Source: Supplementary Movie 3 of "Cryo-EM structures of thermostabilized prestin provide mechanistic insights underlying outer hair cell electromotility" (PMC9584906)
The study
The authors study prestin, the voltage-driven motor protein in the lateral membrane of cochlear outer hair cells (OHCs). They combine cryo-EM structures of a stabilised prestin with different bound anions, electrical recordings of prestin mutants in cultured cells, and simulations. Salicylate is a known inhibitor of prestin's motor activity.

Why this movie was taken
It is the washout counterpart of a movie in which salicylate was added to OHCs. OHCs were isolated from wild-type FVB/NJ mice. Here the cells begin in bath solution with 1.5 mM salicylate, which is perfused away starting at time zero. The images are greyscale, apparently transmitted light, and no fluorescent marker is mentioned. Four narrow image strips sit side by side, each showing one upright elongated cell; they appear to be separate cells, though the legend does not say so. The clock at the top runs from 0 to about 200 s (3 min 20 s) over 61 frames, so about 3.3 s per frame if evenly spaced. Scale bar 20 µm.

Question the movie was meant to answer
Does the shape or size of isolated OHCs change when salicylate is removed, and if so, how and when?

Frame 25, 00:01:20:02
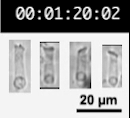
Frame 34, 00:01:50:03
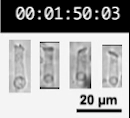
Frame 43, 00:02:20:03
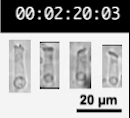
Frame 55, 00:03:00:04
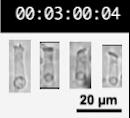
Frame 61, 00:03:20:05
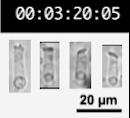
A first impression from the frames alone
The third cell widens so much that its apparent lateral membrane area does not fall, which conflicts with a simple prestin-area decrease. Seen: by the notes' measurements the third cell's plate-to-nucleus spacing falls about 8% while its shaft widens about 11%. Inference: for a circular cylinder, lateral area scales with length times width, so 0.92 x 1.11 is about 1.02 (area flat or slightly up), and shaft volume, 0.92 x 1.11 squared, rises about 13%. The second cell (about 6% shorter, roughly 6% wider if about 5 µm across) gives nearly constant area with some volume gain. The fourth (about 5% shorter, 0.1 to 0.2 µm wider) gives a small area decrease, the pattern expected at constant volume. The notes explain the shortening by prestin settling at a smaller area, but the two strongest responders look more like water entry or an area-conserving change of axial versus circumferential strain. Both could follow salicylate removal: efflux of salicylate and its counter-ion could disturb osmotic balance, and the cortex is known to be mechanically anisotropic. The width rests on one or two image pixels and could be exaggerated by flattening, roll or focus.

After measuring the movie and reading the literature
Hair cells widen as they shorten after salicylate
When salicylate is washed away, all four outer hair cells in this movie get wider as they get shorter, but only one of the four widens so much that its outline suggests it gained volume without losing wall area, and the coarse flat images cannot say whether water entry, flattening or poor health of that cell is the cause.

Outer hair cells are pressurised cylinders, so how their width answers a change in length tells something about the force behind it. The first reader proposed that the third cell widens so much during salicylate washout that its wall area does not fall, in conflict with a simple shrinkage of prestin.

What cannot be tested comes first. There are no three-dimensional outlines, no solution-exchange control and no prestin-null cells, so cause and true volume are open.

The observation in cell 3 holds. It shortens 7.7% between plate and nucleus, and its shaft widens 9-14% by three wall definitions and three ways of measuring, about half a micrometre. Known artificial stretches are read back correctly and the plate does not lengthen. Widening starts near frame 27, after the shortening, and has not ended at frame 61; before it, apparent area dips by about 1.4%.

All four washout cells widen as they shorten, and three of three measured cells narrow as they lengthen in salicylate. Only cell 3, however, keeps or gains area wherever the membrane is placed, from dark line to bright halo (+1.6 to +8.0%). For the other three the sign depends on that choice (cell 2 +3.7 to -1.1%, cell 4 +1.7 to -1.2%). A prestin-sized loss of a percent or so could hide there. In the addition movie half-edge area even rises slightly in three of three cells, as expanding prestin would predict, and width strain is compatible with nearly constant volume. So the general conflict with prestin is not supported.

What remains is cell 3's apparent volume gain, 12 to 26% if its section stays round, which prestin shrinkage cannot supply alone. Swelling is the simplest reading, since mouse OHCs shorten and widen in mildly hypotonic solution (PMC12591118). Against it, the nuclei show no isotropic swelling, the upper shaft hardly widens, and the plate becomes thinner in view, so roll or flattening is possible. The cell is also far from the published mean of -2.9 +/- 1.5% and may be unhealthy.

The paper reports length only, in its legends and Supplementary Fig. 12a; a referee did ask to exclude structural disruption. A salicylate derivative lengthening OHCs without prestin is also in print (PMC5560734). I judge this a real shape change of a known kind, with swelling likely but unproven in one cell of four.

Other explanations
1. Near-constant-volume shortening with a small prestin area decrease, for cells 1, 2 and 4 (about 40% for those three; about 5% as the whole account of cell 3). For: with the outer halo as wall, areas fall 0.6, 1.1 and 1.2%; the authors cite prestin-dependence of the salicylate capacitance effect. Against: volume still rises 0.5-3.8% by halo, more by edge; cell 3 widens over twice what it allows.
2. Roll, flattening or focus inflating cell 3's width (about 25%). For: one pixel; plate thickness falls 4.09 to 3.46 px; little widening in the upper shaft; dark object by the right wall; two-dimensional view. Against: plate length steady (9.35 to 9.23 px), left-wall gradient steady, three wall definitions agree, smooth course.
3. Cell 3 deteriorating, or a perfusion/osmotic mismatch, unrelated to salicylate (about 20% as the cause of its excess; this overlaps with swelling as the immediate cause). For: 7.7% is far from the published mean -2.9 +/- 1.5%, and there is no plateau. Against: Movie 2 reverses the sign of the shared change, but that does not test cell 3's excess. The OHC bath osmolality was not found in the Methods passages.

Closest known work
Nearest opened: PMC12591118 (passages). Isolated mouse OHCs in hypotonic 285 mOsm solution shorten and widen, volume computed as a cylinder, more so without LRRC8A. Same: coupled shape change and method. Differs: osmotic stimulus, no salicylate. Left as new: that the same pattern appears during salicylate washout (4 of 4 cells) with clear apparent volume gain in 1 of 4.
PMC5560734 (passages): the salicylate derivative diflunisal lengthens OHCs by up to 8%, attributed to membrane partition and not prestin. Differs: other drug, patch-clamped cells, no washout width series. It lists Dieler et al. 1991 on salicylate and subsurface cisternae (title only seen).
PMC10628124 (passages): prestin compact and expanded states differ in membrane area; protein level only.
PMC9584906 (source): length only.
From memory, untested: guinea pig work of the early 1990s on reversible turgor loss in salicylate, and osmotic OHC swelling at near-constant area. Six searches aimed at cell shape did not return it, so this may already be known.

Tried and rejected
Rejected after the last check: a general area-conserving slope near -1. Without cell 3 it is -1.32, -0.91 or -0.70 by trough, edge or halo, and in Movie 2 -0.99, -0.69, -0.55. The earlier single value of -0.96 hid this spread.
Half-edge tracking with narrow moving windows failed for cells 2 and 4 (impossible jumps of 30-45%); replaced by wall registration. Sliding of a tapered cell through fixed rows explains some of cell 2's widening (+8.3 to +6.6%) but none of cell 3's. Nuclear diameter gave no isotropic swelling, against the reading. Plate length gave no magnification change in cell 3. Cell 2's early width coincides with sway and a passing object, not used. Debris trackers were unstable and discarded.

